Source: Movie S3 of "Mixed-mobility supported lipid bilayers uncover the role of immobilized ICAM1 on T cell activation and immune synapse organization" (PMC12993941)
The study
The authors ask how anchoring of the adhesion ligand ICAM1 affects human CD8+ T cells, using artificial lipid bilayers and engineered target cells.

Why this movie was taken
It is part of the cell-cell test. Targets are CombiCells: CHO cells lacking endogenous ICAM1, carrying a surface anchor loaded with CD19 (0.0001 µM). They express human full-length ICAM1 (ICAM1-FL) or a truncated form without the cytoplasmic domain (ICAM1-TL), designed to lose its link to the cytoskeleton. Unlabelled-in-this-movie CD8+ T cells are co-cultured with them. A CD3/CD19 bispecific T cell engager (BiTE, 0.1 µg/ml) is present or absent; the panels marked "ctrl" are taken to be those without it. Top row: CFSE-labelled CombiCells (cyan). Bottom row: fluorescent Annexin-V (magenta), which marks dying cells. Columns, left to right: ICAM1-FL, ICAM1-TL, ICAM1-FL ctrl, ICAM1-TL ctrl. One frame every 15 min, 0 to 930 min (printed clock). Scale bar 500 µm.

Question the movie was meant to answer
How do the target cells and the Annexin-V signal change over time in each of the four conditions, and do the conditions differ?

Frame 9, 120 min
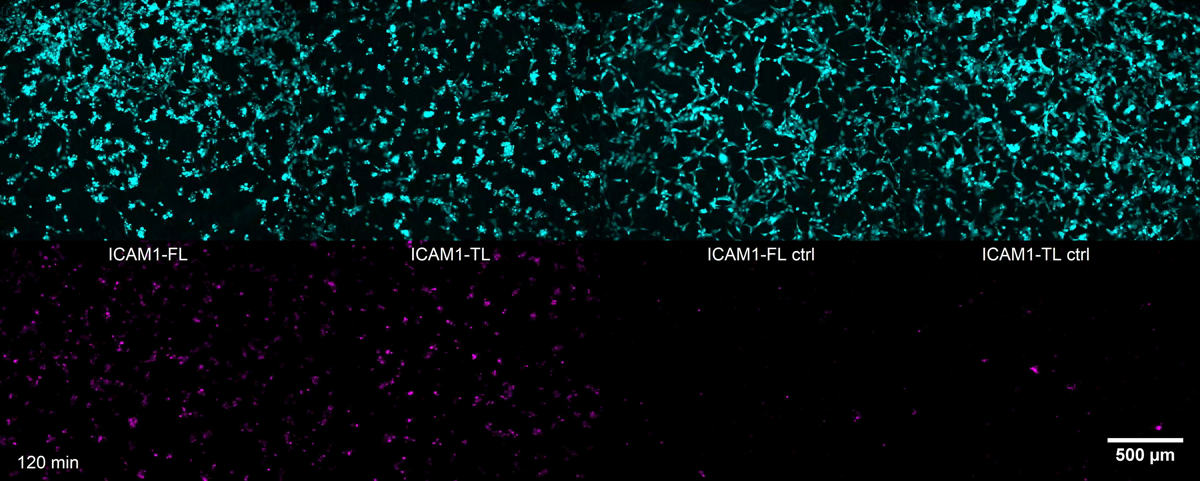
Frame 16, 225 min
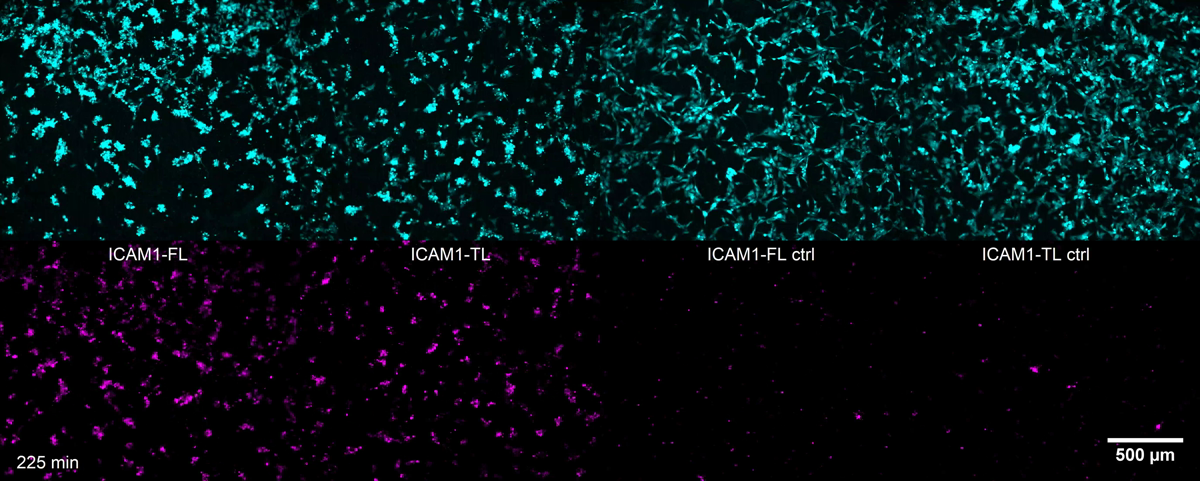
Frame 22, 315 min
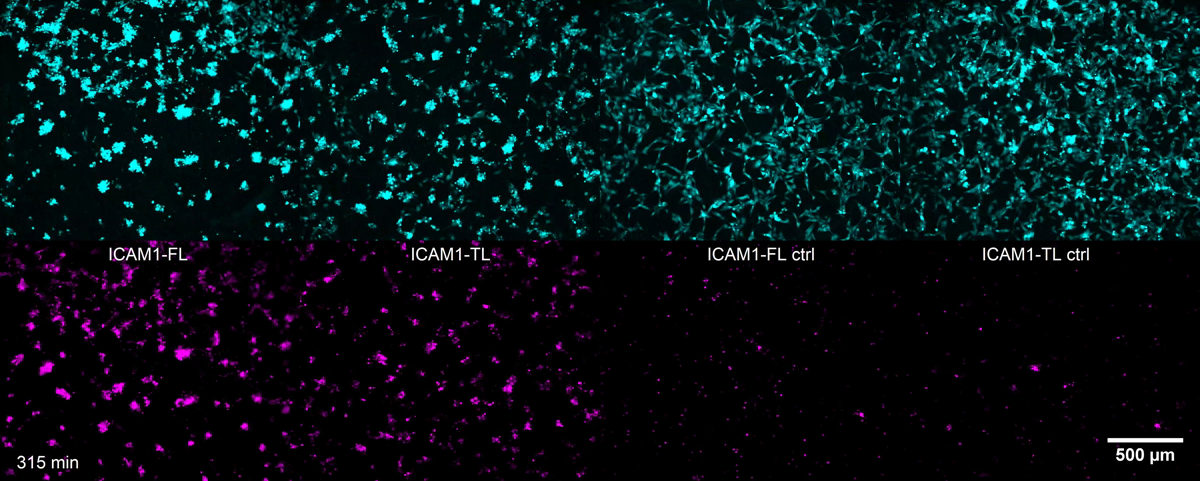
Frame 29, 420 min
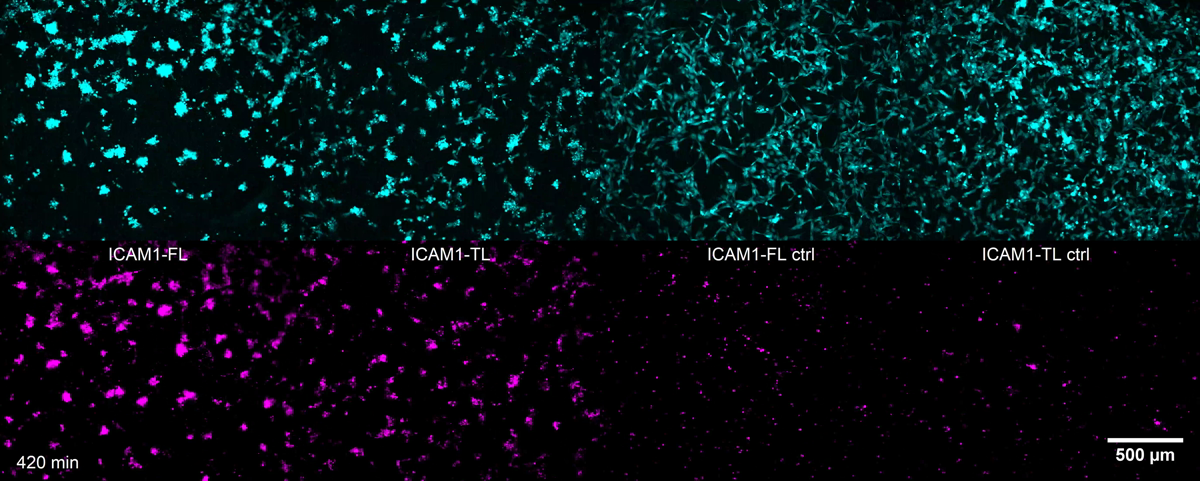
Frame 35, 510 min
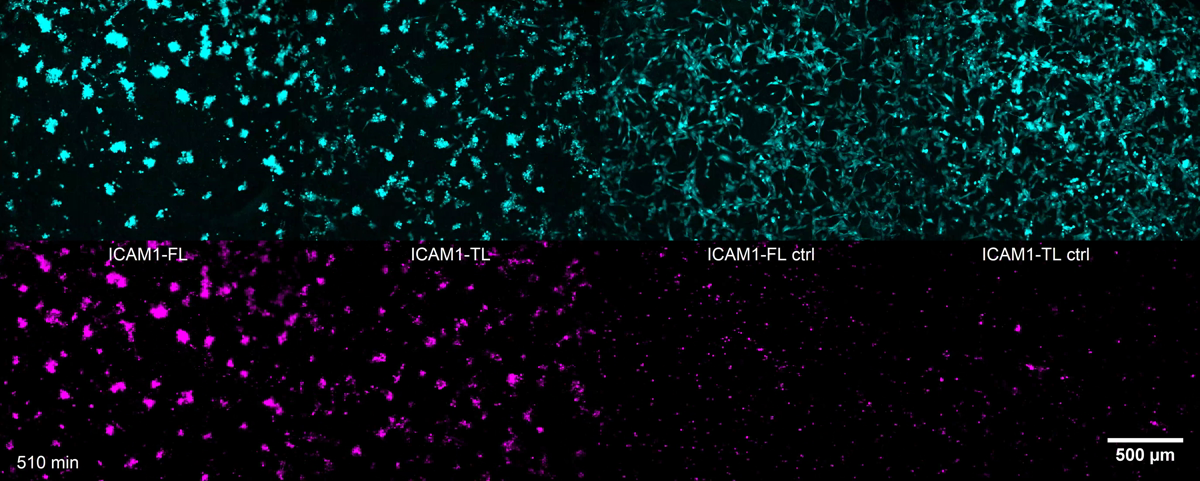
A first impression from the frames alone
The ICAM1 tail may affect target retraction and compaction more than the start of death. Seen: Annexin-V spots appear in ICAM1-TL at least as early and as brightly as in ICAM1-FL between 45 and 120 min. From about 225 min ICAM1-FL targets nevertheless lose cover faster and form larger, denser clumps. My notes record Annexin-V per starting target converging later, while the cover gap persists to 930 min (about 33% against 59% of the start). Established: T cells pull on ICAM1 through LFA-1, and the ICAM1 tail can couple to cortical actin. Inference: the anchored tail may mainly transmit force that peels and gathers targets, with a smaller effect on phosphatidylserine exposure. Cover loss and killing would then be partly separate readouts. Different starting density and one field per condition weaken the comparison.

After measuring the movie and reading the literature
Anchored ICAM1: more killing, then extra target loss
In one field per condition, targets with anchored ICAM1 are killed more completely, and their dying area also shrinks or disappears faster than in tail-less targets, but nothing shows retraction independent of death and the early tie in death signal comes from uneven cell density.

The main limits come first: one field per condition, cells about 3 px wide, T cells unlabelled. Cause and mechanism cannot be tested here.

The first reader saw Annexin-V start no later on tail-less ICAM1 targets, while full-length targets later lost more cover. Both are in the pixels. At 60 min Annexin area per starting target area is 0.06 FL and 0.09 TL; at 930 min cover is 0.32 and 0.63, while controls without BiTE hold theirs.

The early order is probably a density effect. FL runs from 0.41 cover at its top to 0.21 at its bottom, and TL is 0.21 throughout. Crowded FL tiles gain Annexin later (r = -0.72). In less crowded FL tiles the TL lead vanishes; FL leads by 165-225 min, though the 120 min difference is unresolved and only 4 of 24 tiles match TL strictly. The paper's three replicates put FL ahead from about 45-60 min.

The tail effect on death is not small. Target area still free of Annexin at 600 min is 0.09 of the start in FL and 0.30 in TL, consistent with the paper's LDH and Annexin results. Annexin per starting target converges because dying cells shrink or leave; over current area the gap is 0.68 v 0.43.

Does FL also lose extra cover? Two tests disagree. At equal surviving fraction, cover is the same (0.83 v 0.83 at half). But FL gets there sooner, so its dead cells are younger. Using TL's rate of dead-area loss, FL should keep 0.64 at 600 min and keeps 0.44; the difference excludes zero. At 420 min, 21 of 24 FL tiles fall below prediction, against 11 of 24 TL tiles. Some of this reflects how thoroughly a region is killed: the 8 most-killed TL tiles lose dead area faster than the rest, with a rate overlapping sparse FL. They still keep more cover (0.73 v 0.54), with somewhat more survivors.

So the first reader is partly right. Excess loss of dying-target area is seen in this FL field. It follows death, and stands beside a clear difference in killing, not in place of it. Pulling through anchored ICAM1 is one untested cause; more hits per target, or fewer living neighbours, are others. The opened figures and text passages do not plot or discuss it. Replicate fields at matched density are needed before it counts as an effect of the tail.

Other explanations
A. The first reader's full idea: the tail mostly drives retraction, with a smaller effect on death. About 10%. For: excess cover loss after death; thicker FL clumps in the lower half at 0.3-0.25 alive, 1.62-1.65 v 1.54-1.58 px. Against: surviving area differs about threefold at 600 min; Annexin leads in the sparser FL tiles by 165-225 min; half-drop of Annexin-negative area precedes half-drop of cover, 195 then 330 min in FL, 165 then 255 in TL.

B. More killing alone, with cover loss a passive result. About 25%. For: equal cover at equal alive fraction; heavily killed TL tiles lose dead area faster than lightly killed ones, and TL residuals track dead density, r = -0.58. Against: the elapsed-time test and the 21 v 6 tile comparison. FL tiles are more fully killed than nearly all TL tiles, so overlap is thin.

C. Density or field artefact. Explains the early Annexin order well. Does not readily explain the late gap, which is present in both dense and sparse FL tiles, but one well each cannot rule out a well effect.

D. Bleaching, dye dilution, thresholds. Unlikely: controls keep cover at >45. Late Annexin saturates in FL, so intensity was not relied on.

E. Annexin on T cells. Small: from 30 min, 78-93% of FL Annexin pixels lie on cyan.

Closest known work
Nearest opened: PMC12993941 (source). Same cells and movie, more killing with FL. Left as new: the movie's dead-target area is lost faster in FL than TL's rate predicts, in one field each.

PMC9184626 (opened): LFA-1 pulling forces guide lytic secretion; CTL talin loss cuts degranulation and lysis. Same: integrin mechanics supports killing. Differs: alters the T cell, not target ICAM1; passages read do not treat target cover.

PMC5261025 (opened): CFSE plus Annexin-V imaging; percent apoptosis is Annexin over CFSE events, and CFSE loss is put down to dead-cell detachment. Same: readout and denominator issue. Differs: no T cells or ICAM1.

PMC8880789 (not opened; abstract): LFA-1/ICAM-1 force tunes T cell activation.

PMC4528487 (not opened; abstract): spatial layout of targets changes CTL killing kinetics.

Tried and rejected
My first conclusion, that cover loss only tracks death, rested on matching by surviving fraction. It ignored the age of dead cells and was narrowed after the elapsed-time test. The 1-px thinning control moved matched cover by 0.09-0.13: it shows sensitivity to that size of change, not to a change hidden by unequal time.

Strict density matching leaves 4 of 24 FL tiles. The 10 sparsest FL tiles start at 0.254; in them the model excess is unresolved at 315 and 930 min but resolved at 420 and 600 min.

Area-weighted cyan object size is dominated by the connected dense FL top (2118 to 194 px) and was rejected as a clumping measure. At cut-off Annexin >50 and 0.3 alive FL cover is 0.59, with no usable TL value. The brightest cyan cut-off (150) falls in controls too and was not used. The elapsed-time result was also seen at cyan cut-off 30; printed output for Annexin >50 was cut off, so it is not claimed there. Movie S2 was not opened because it shows T cells on bilayers without targets.

